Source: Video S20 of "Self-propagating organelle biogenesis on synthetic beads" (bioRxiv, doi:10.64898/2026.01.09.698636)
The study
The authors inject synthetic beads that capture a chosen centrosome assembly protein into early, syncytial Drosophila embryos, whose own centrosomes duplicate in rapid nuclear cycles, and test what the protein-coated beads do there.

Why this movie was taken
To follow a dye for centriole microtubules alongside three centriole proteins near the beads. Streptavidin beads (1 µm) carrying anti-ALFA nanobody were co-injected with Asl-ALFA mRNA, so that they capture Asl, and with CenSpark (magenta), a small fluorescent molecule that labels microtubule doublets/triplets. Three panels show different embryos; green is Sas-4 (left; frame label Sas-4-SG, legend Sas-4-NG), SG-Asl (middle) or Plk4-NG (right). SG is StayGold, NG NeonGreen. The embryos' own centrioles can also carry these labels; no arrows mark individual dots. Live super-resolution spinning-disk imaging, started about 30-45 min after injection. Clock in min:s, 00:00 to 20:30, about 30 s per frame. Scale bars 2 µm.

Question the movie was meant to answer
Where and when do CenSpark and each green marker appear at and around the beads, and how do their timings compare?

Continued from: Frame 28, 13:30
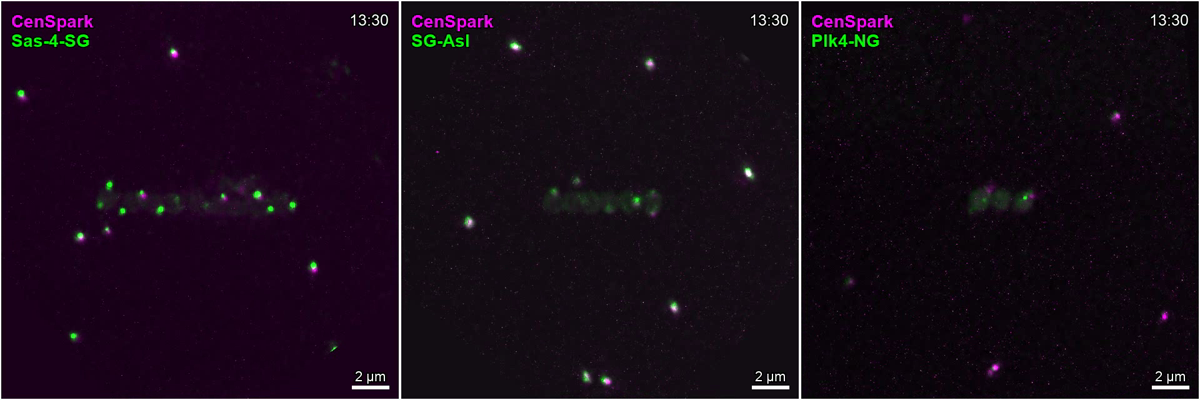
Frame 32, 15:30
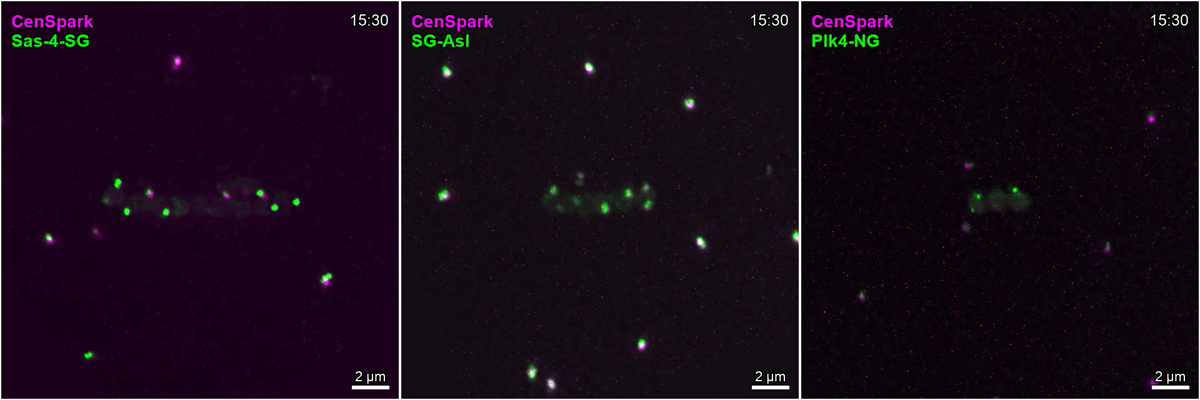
The Asl beads in the Plk4 embryo are now releasing a second set of centriole-like structures, the clearest sign so far that the bead surface is reused. CenSpark sits at the outer edges of both end beads at 14:00. One spot is about 2 µm from the nearest bound Plk4 by 14:30, already with Plk4 of its own, and nearly 5 µm from the beads by 15:30. Two others, with little Plk4, flank the opposite end, each about 1-1.5 µm out, while compact, CenSpark-poor Plk4 stays on the beads. This comes roughly 11 minutes after the first release, close to a late syncytial cycle in other work, so the embryo's cell-cycle clock probably sets the rhythm, although Plk4 oscillations can also run without it (PMC7327525).

On the Asl chain, about five foci are now established. At the lower end-bead site, CenSpark was visible first and Asl strengthened afterward, as in fly daughters. Two others are bright in Asl with weaker CenSpark, so Asl loading can also run ahead of the wall signal.

Sas-4 foci largely hold; the youngest far-end focus still lacks clear CenSpark after about 4.5 minutes.

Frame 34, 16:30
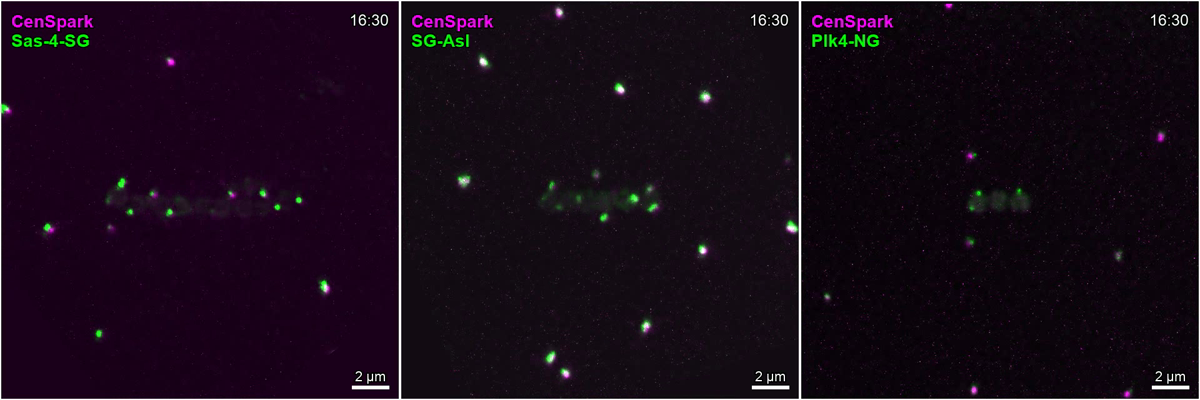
The second-generation structures released from the Asl beads are now recruiting Plk4 more widely. Both CenSpark spots flanking one end of the Plk4 chain carried little Plk4 at 15:30. The upper gains a Plk4 spot by 16:00 and keeps it beside CenSpark, and by 16:30 the lower is Plk4-rich, as the two move out to about 2 µm. Three compact, CenSpark-poor Plk4 foci stay on the beads. Beads and released structures therefore carry Plk4 together here, which favours a shared cytoplasmic rhythm, although some free centrioles remain mostly CenSpark-positive.

On the Asl chain, the middle focus shifts about half a micrometre outward, just clear of the bead haze, with only weak CenSpark. An Asl-rich assembly may thus loosen from the bead while its wall is still slight. The lower end focus elongates and keeps weak CenSpark.

Sas-4 foci hold their places. The youngest still lacks clear CenSpark after about 5.5 minutes, but the other young foci begin to show a faint trace of it, so wall assembly may be slow there rather than absent.

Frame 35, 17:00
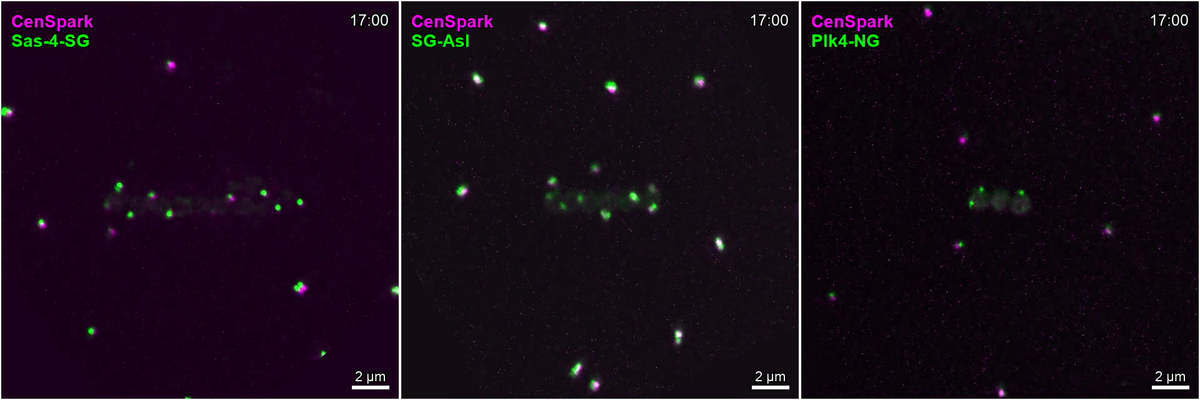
The Asl assemblies now appear to be adding walls to foci that loaded Asl first. The middle focus, Asl-rich with weak CenSpark at 16:30, has stronger CenSpark at its core by 17:00 with Asl around it. The elongated lower end focus resolves into adjoining Asl-rich and CenSpark-rich parts. Their positions have swapped relative to the weak CenSpark at 16:30, so the structure has probably turned, and I would not read this as daughter formation. Two free centrioles in the same embryo become elongated or double, one with a smaller Asl-positive partner about 0.35 µm away, suggesting a pair starting to disengage or tilting into view.

In the Plk4 embryo, the upper released structure loses more than half its Plk4 signal over this half minute and moves almost another micrometre outward. The lower one now has a distinct Plk4 spot beside CenSpark, fitting a daughter site. The bead foci remain CenSpark-poor.

Among the young Sas-4 foci, four carry faint CenSpark, while the youngest still lacks it clearly after about 6 minutes.

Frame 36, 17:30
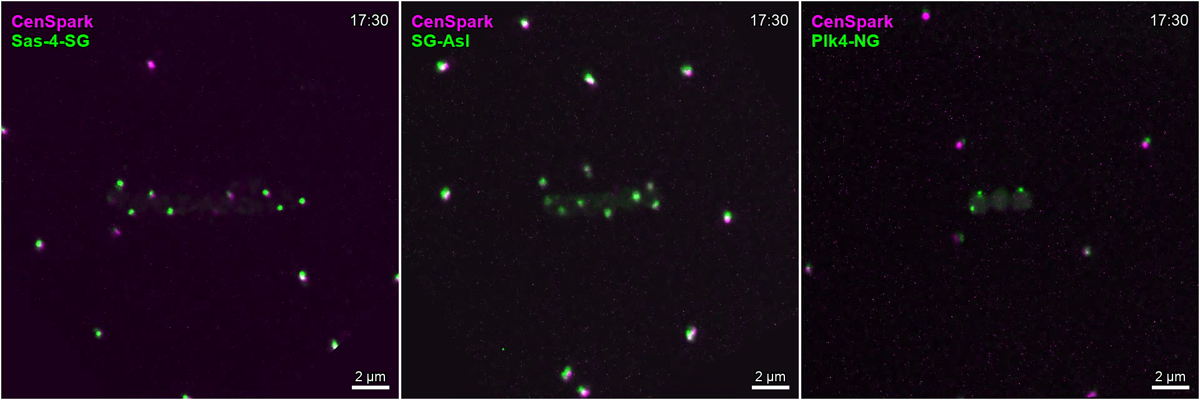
The Asl sites have not clearly advanced over this half minute, though their walls still seem to be building over a longer span. CenSpark dips by about a sixth to a quarter at the middle and lower end foci, yet stays above its 15:30 level at both. Doublets are unlikely to be lost in 30 s, so tilt or slight defocus probably explains the dip. The outlying focus above the chain elongates, with a weak Asl tail toward the bead, but one frame cannot show a partner. One elongated free centriole is compact again, weakening the disengagement reading.

In the Plk4 embryo, three compact, CenSpark-poor foci persist on the beads. The lower released structure is dimmer and its Plk4 spot less distinct, while a more distant centriole now shows Plk4 beside CenSpark, so loading looks only loosely synchronous.

In the Sas-4 embryo, wall signal is rising at the second-generation sites: the four young foci carry about twice the CenSpark they had at 15:30. The youngest lacks clear CenSpark after about 6.5 minutes.

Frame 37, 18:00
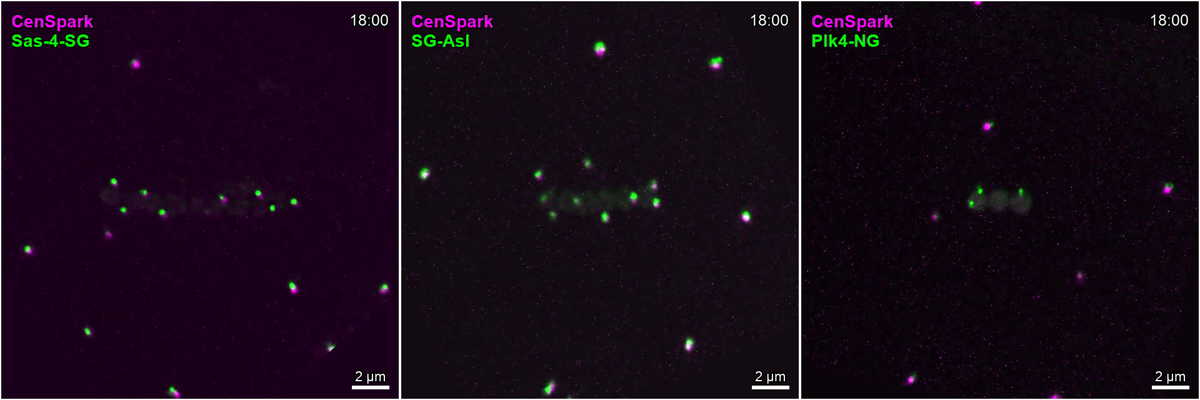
The second generation of Sas-4 sites is now gaining walls. CenSpark is clear beside three of the foci that formed around 09:30-10:30, still faint at a fourth and not yet clear at the youngest. Sas-4 again led the wall, this time by roughly eight minutes at these sites, which repeats the order of the first generation.

In the Plk4 embryo, Plk4 falls on some released structures while the Asl beads hold it. The distant centriole that had a Plk4 spot at 17:30 loses about a third of it, and a dim, CenSpark-dominated spot near the beads is probably the lower structure, moved and reduced in Plk4. The upper one, about 1 µm farther out, shows its Plk4 spot again, so the released population is not falling in step. Three compact, CenSpark-poor Plk4 foci remain, consistent with dense Asl delaying the decline locally.

On the Asl chain, CenSpark strengthens beside several foci, including both at one end and the middle one, which supports tilt or defocus as the cause of the earlier dip. The outlying focus is compact again, so its tail was not a lasting partner.

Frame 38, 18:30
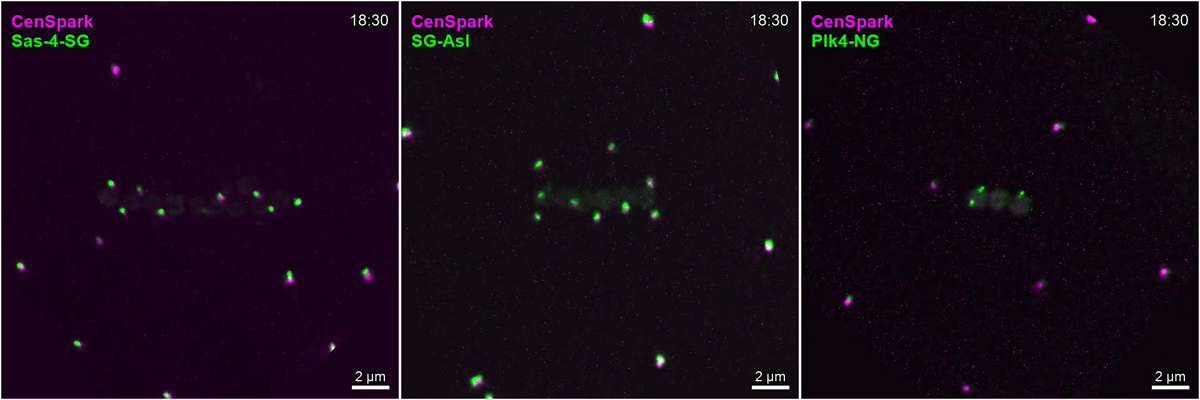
The Asl sites are now starting to shed this generation from both ends. The outlying Asl focus moves nearly 1 µm farther from the chain, with stronger CenSpark on one side. The lower focus at one end, strongly CenSpark-positive, shifts about half a micrometre and lies just off the bead. At the opposite end two more foci, with weaker CenSpark, are also clear of the beads by about 0.7 and 1.2 µm. Release probably proceeds as microtubules act on these structures, and strong wall signal does not seem to be required first.

Free centrioles in the Asl and Plk4 embryos sweep around the chains in the same sense. This is probably bead-chain rotation removed by image alignment, so distance from the beads is more informative than path.

Plk4 remains in small, CenSpark-poor bead foci while most released structures are CenSpark-dominated, supporting the delayed local decline. Sas-4 foci hold, and the four young ones now carry CenSpark, while the youngest shows only a trace after about 7.5 minutes. In that embryo walls are forming before release.

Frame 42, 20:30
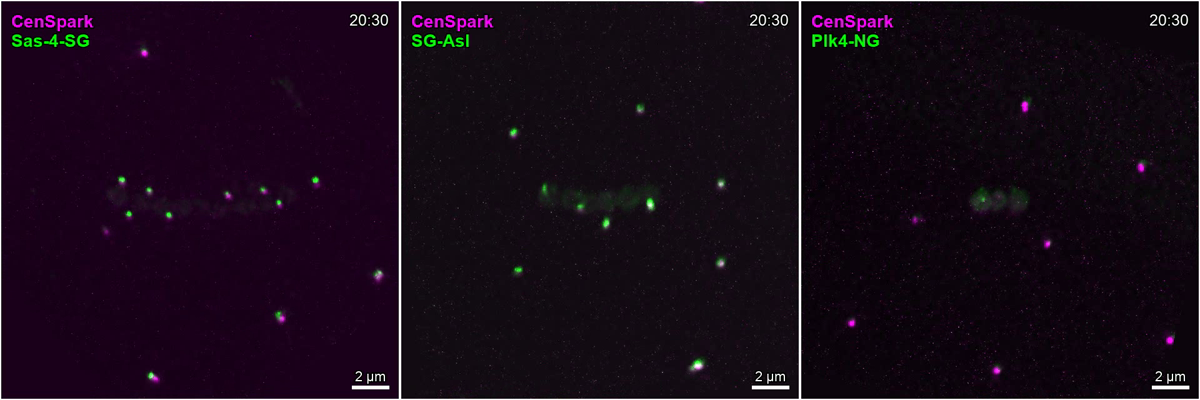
The Asl beads now release most of their second generation while Plk4 fades from the bead surface. On the Asl chain, five foci are off both ends and one side by 19:00 and most are about 3-4 µm clear by 20:30. The two at one end carry clear CenSpark, whereas one at the other end stays Asl-dominated. Their spread in several directions favours forces on individual structures, probably through microtubules, over rotation or uniform flow. Four foci stay at or near the beads, one bright, elongated and now strongly CenSpark-positive.

In the Plk4 embryo, three bead foci at 19:00 drop to one clear focus by 19:30 and a faint one by 20:30, so dense Asl again delays rather than prevents the decline. Bead Plk4 was also low around 02:00 and 11:30, suggesting a rhythm of roughly 9-10 minutes, plausibly tied to the embryo's cycle. Free structures keep strong CenSpark, so walls outlast Plk4.

In the Sas-4 embryo, all the second-generation foci now carry CenSpark, the youngest from about 20:00, some nine minutes after its Sas-4 appeared. The end focus that moves off its bead by 20:30 is CenSpark-positive too, so there a wall precedes release.

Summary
Captured Asl turns the beads into surfaces that repeatedly build centriole-like structures. Plk4 and Sas-4 gather in compact foci from 00:00, with Asl foci above a faint bead haze. On the Plk4 beads, CenSpark rises as Plk4 falls (01:00-02:00), then CenSpark-positive structures leave while Plk4 reloads on the bead (02:30-05:00). The Asl chain sheds most of its foci, many CenSpark-positive, by 09:00. A second round follows: bead Plk4 falls by 09:30-11:30, CenSpark returns there from about 11:00, Plk4 reloads at 12:30-13:00, and CenSpark structures leave at 14:00-15:30, several carrying Plk4. Asl foci rebuild with rising CenSpark and disperse at 18:30-20:30, as bead Plk4 fades once more. Sas-4 foci gain CenSpark in two waves: the first set at about 05:00-09:00, the set formed at 09:00-11:00 by 18:00-20:00. The likely sequence is local Plk4 recruitment, Sas-4-containing assembly, wall formation, then release, probably through microtubule forces. Cell-cycle control is probable, but no cycle marker is shown.

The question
Largely answered for order, partly for timing. All three markers form discrete bead foci, and CenSpark appears at those foci, at bead edges and on released structures. On Plk4 beads, CenSpark is absent while Plk4 is high (04:30-09:00) and appears as it falls (01:00-02:00, 11:00-13:00), so one Plk4 wave precedes the next CenSpark wave by about six minutes. Sas-4 precedes detectable CenSpark in both generations, by roughly eight to nine minutes in the second. Asl and CenSpark mostly rise together (01:00-06:00, 12:30-18:30); CenSpark came first at some sites (10:30-11:30, an end bead at 13:30), Asl at others. Exact comparison fails because the markers are in separate, unsynchronised embryos, initial recruitment was missed, and CenSpark fluctuates with focus or tilt. Some free dots may be embryonic centrioles.

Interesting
1. Bead Plk4 is low near 02:00, 11:30 and 20:30. Free structures follow a similar rhythm, high near 06:30 and again at about 16:30, but the beads load first and, after the first wave, lose Plk4 later. This could reflect cell-cycle control or the Plk4 oscillator itself, which can run autonomously (PMC7327525). Moderately sure, from one embryo. Test: image Plk4 beads with a nuclear-cycle marker, then arrest the cycle.

2. Plk4 and Sas-4 concentrate in a few foci per bead, sometimes two, although the Asl haze is broad. Plk4 may break symmetry on a surface without a centriole, as a reaction-diffusion model allows (PMC10659181). Confident in the foci, less so in the cause. In another movie of this study, beads with Asl labelled as lacking Plk4 binding form no lasting Plk4 foci. Test: vary Asl density or bead size, and inhibit Plk4 or remove Ana2.

3. Every second-generation Sas-4 focus eventually gains CenSpark, and the one leaving its bead at 20:30 carries it. Some Asl foci leave with only weak CenSpark, so how much wall release needs is open. Moderate confidence, since CenSpark could miss short or tilted walls. Test: correlative electron tomography across the Sas-4-to-CenSpark lag, plus microtubule depolymerisation to test release.

